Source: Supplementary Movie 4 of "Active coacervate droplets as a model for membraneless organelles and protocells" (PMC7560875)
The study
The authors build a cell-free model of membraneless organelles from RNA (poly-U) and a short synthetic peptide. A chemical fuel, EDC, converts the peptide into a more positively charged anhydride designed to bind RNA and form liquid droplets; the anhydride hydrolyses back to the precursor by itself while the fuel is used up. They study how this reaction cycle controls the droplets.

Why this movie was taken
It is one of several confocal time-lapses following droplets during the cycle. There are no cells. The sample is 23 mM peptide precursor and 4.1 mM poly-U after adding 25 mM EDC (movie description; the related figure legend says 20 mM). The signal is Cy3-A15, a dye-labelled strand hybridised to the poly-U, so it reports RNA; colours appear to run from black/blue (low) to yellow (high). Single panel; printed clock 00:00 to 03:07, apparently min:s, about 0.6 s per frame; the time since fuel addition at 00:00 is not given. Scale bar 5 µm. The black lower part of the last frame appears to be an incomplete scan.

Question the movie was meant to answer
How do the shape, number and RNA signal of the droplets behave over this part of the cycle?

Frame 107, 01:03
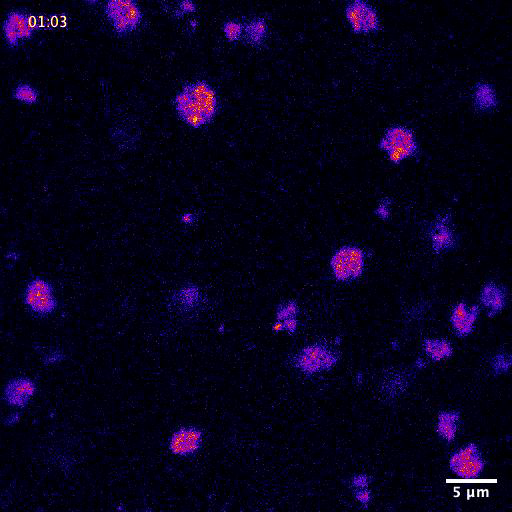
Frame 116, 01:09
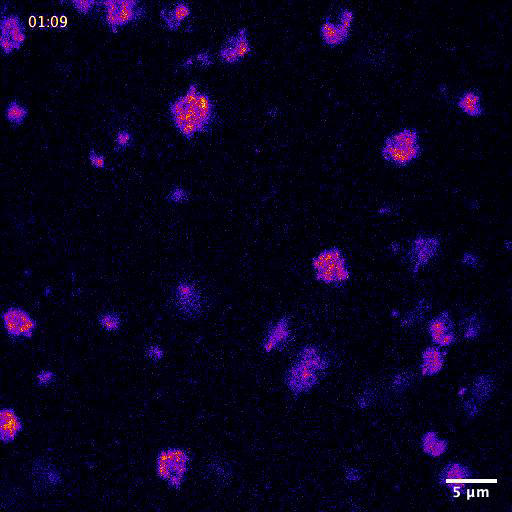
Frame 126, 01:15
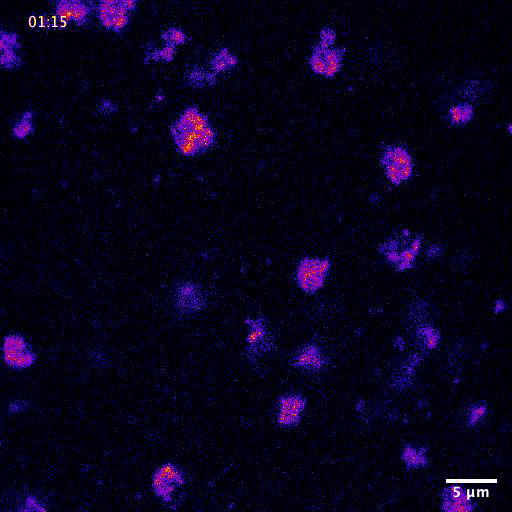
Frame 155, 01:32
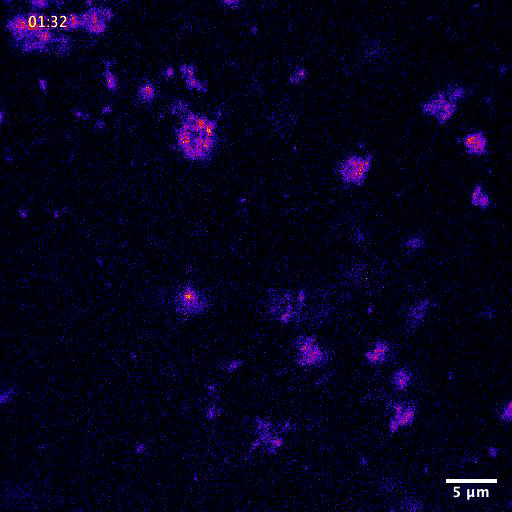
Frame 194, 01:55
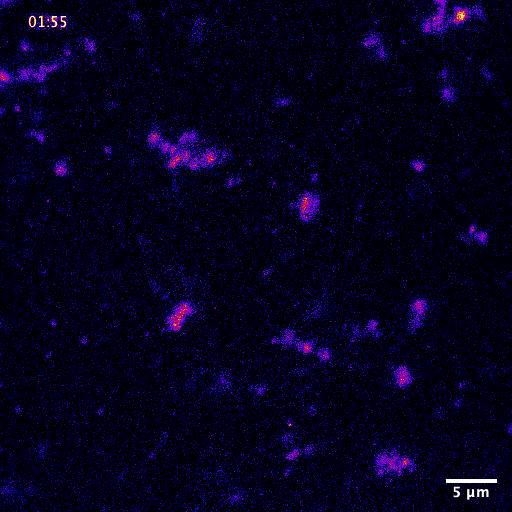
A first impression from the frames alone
The droplet that unravels into a string first stops drifting, which suggests it landed or became tethered before opening up. Seen: this droplet drifts several micrometres downward between about 00:31 and 01:14, then stays within roughly 2–3 µm of one place until 02:19. Its right-hand neighbour keeps moving left and down by about 9 µm between 01:15 and 01:46. Patchiness, dim pockets and the roughly 8 µm string develop after the stall. Inference: adhesion or pinning could hold the parts apart, so failure to round up need not mean low surface tension or gelation in free solution. A slower flow layer near the glass could also explain the stall.

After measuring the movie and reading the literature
A stalled, dissolving droplet: not shown to be stuck
One RNA droplet stops drifting before it breaks up, but while still whole it jiggles more than three bodies that are held in place, so firm sticking is unlikely, although a loose tether cannot be ruled out.

What is missing comes first. The movie has no depth information, no change of surface treatment and few tracers beside the droplet. Contact with glass cannot be tested directly, and the sequence of stall then opening is seen in one droplet.

The first reader's description holds. The large droplet drifts down at about 0.3 µm/s, then moves only 0.5 µm net in 26 s, while its neighbour travels about 9 µm over a similar period. It later opens from 5.2 µm to a lobed clump of 8-9 µm. Some early lengthening is debris touching it.

Firm pinning is not supported. While whole, the stalled droplet jiggles more than three of three held bodies: step variance 0.107-0.128 µm² against 0.013-0.047. At its measured mobility, so small a net move needs no anchor if the flow beside it ceased. Median drift in the field did fall about threefold then, though accumulating static bodies bias that figure and some nearby pieces still moved. Its long shape shortens to 5.7 µm within a few frames, which does not suggest fixed anchors, although parts leaving focus could look the same.

Being held is also not sufficient for opening. Of three held bodies, one was followed by a chain of about 9-10 µm and two stayed compact. The nearly immobile droplet in Movie 3 sheds pieces without stringing out.

Several measurements go the other way. Once a held body begins to change shape, it jiggles as much as the target, so jitter cannot exclude contact during opening. In a short window before debris arrives, the target's jitter, 0.070-0.088, lies between drifting and held. Its mobility fell by about a third. The single drifting neighbour opened much less, also relative to its size. A loose tether that helps pieces stay together therefore remains possible (about 0.25).

The paper reports the break-up and attributes it to loss of the activated peptide. Related later work attributes surviving fragments to solid specks of long RNA, and similar division occurs inside oil-enclosed microreactors. I found no mention of the stall. The most likely reading is ordinary: hovering in slow flow while the material loses cohesion (about 0.60). Z-stacks and paired surface treatments would settle it.

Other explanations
(a) Firm multipoint pinning before opening, ~0.08. For: fixed bodies exist in the field, and 1 of 3 held bodies gave a long chain (debris passing there may contribute). Against: target jitter above 3 of 3 held bodies while whole; no sharp fixed patch at its site at f265-312.
(b) Loose tether or weak contact, possibly gained during opening, ~0.25. For: lower D and intermediate debris-free jitter; greater opening than the drifting neighbour; nearby pieces still moving; residual fixed correlation 0.52 at the site against 0.04-0.10 in empty areas. Against: diffusion at D 0.04 alone predicts rms 2.0 µm in 26 s, so 0.5 µm net needs no tether if local flow ceased; the correlation may be body A's haze.
(c) Other droplets' debris accounts for the length, ~0.05; contributes before ~f165.
(d) Stage drift, focus, frame errors, ~0.02: neighbour moves while body A is fixed. Focus does alter apparent size, notably f60-85.

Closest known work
Nearest: PMC7560875 (source, opened): same break-up, cause given as loss of anhydride; does not discuss stalls. Left as new: only that one droplet stalled ~20-25 s before it opened fully.
PMC13485242 (passages opened): related fuel-dependent droplets break into tens of fragments; survivors attributed to solid speckles of long poly-U. A material cause, no tether.
PMC9400878 (passages opened): similar fuel-driven droplets decay and divide inside oil-enclosed microreactors, so an open slide is not needed for break-up; strings not tested.
PMC10582082 (passages opened): related active droplets wet a reactor wall; different geometry.
PMC11145189 (passages opened): condensate adhesion to glass can alter properties and Pluronic F127 lowers it; no dissolving droplets in the passages read.

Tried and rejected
Two early trackers failed or jumped to another body and were replaced. My first use of jitter to say the body was free throughout is withdrawn: body A, once opening, jitters equally. Statement that body A stays compact until ~f226 is narrowed to a 90th percentile of 5.1 µm. Local flow is too sparse to separate a lull from a tether. The upper-left body reaches 8-11 µm while moving but merges with others at the edge, so it is not used. Late fixed-patch correlation is ambiguous at the target.

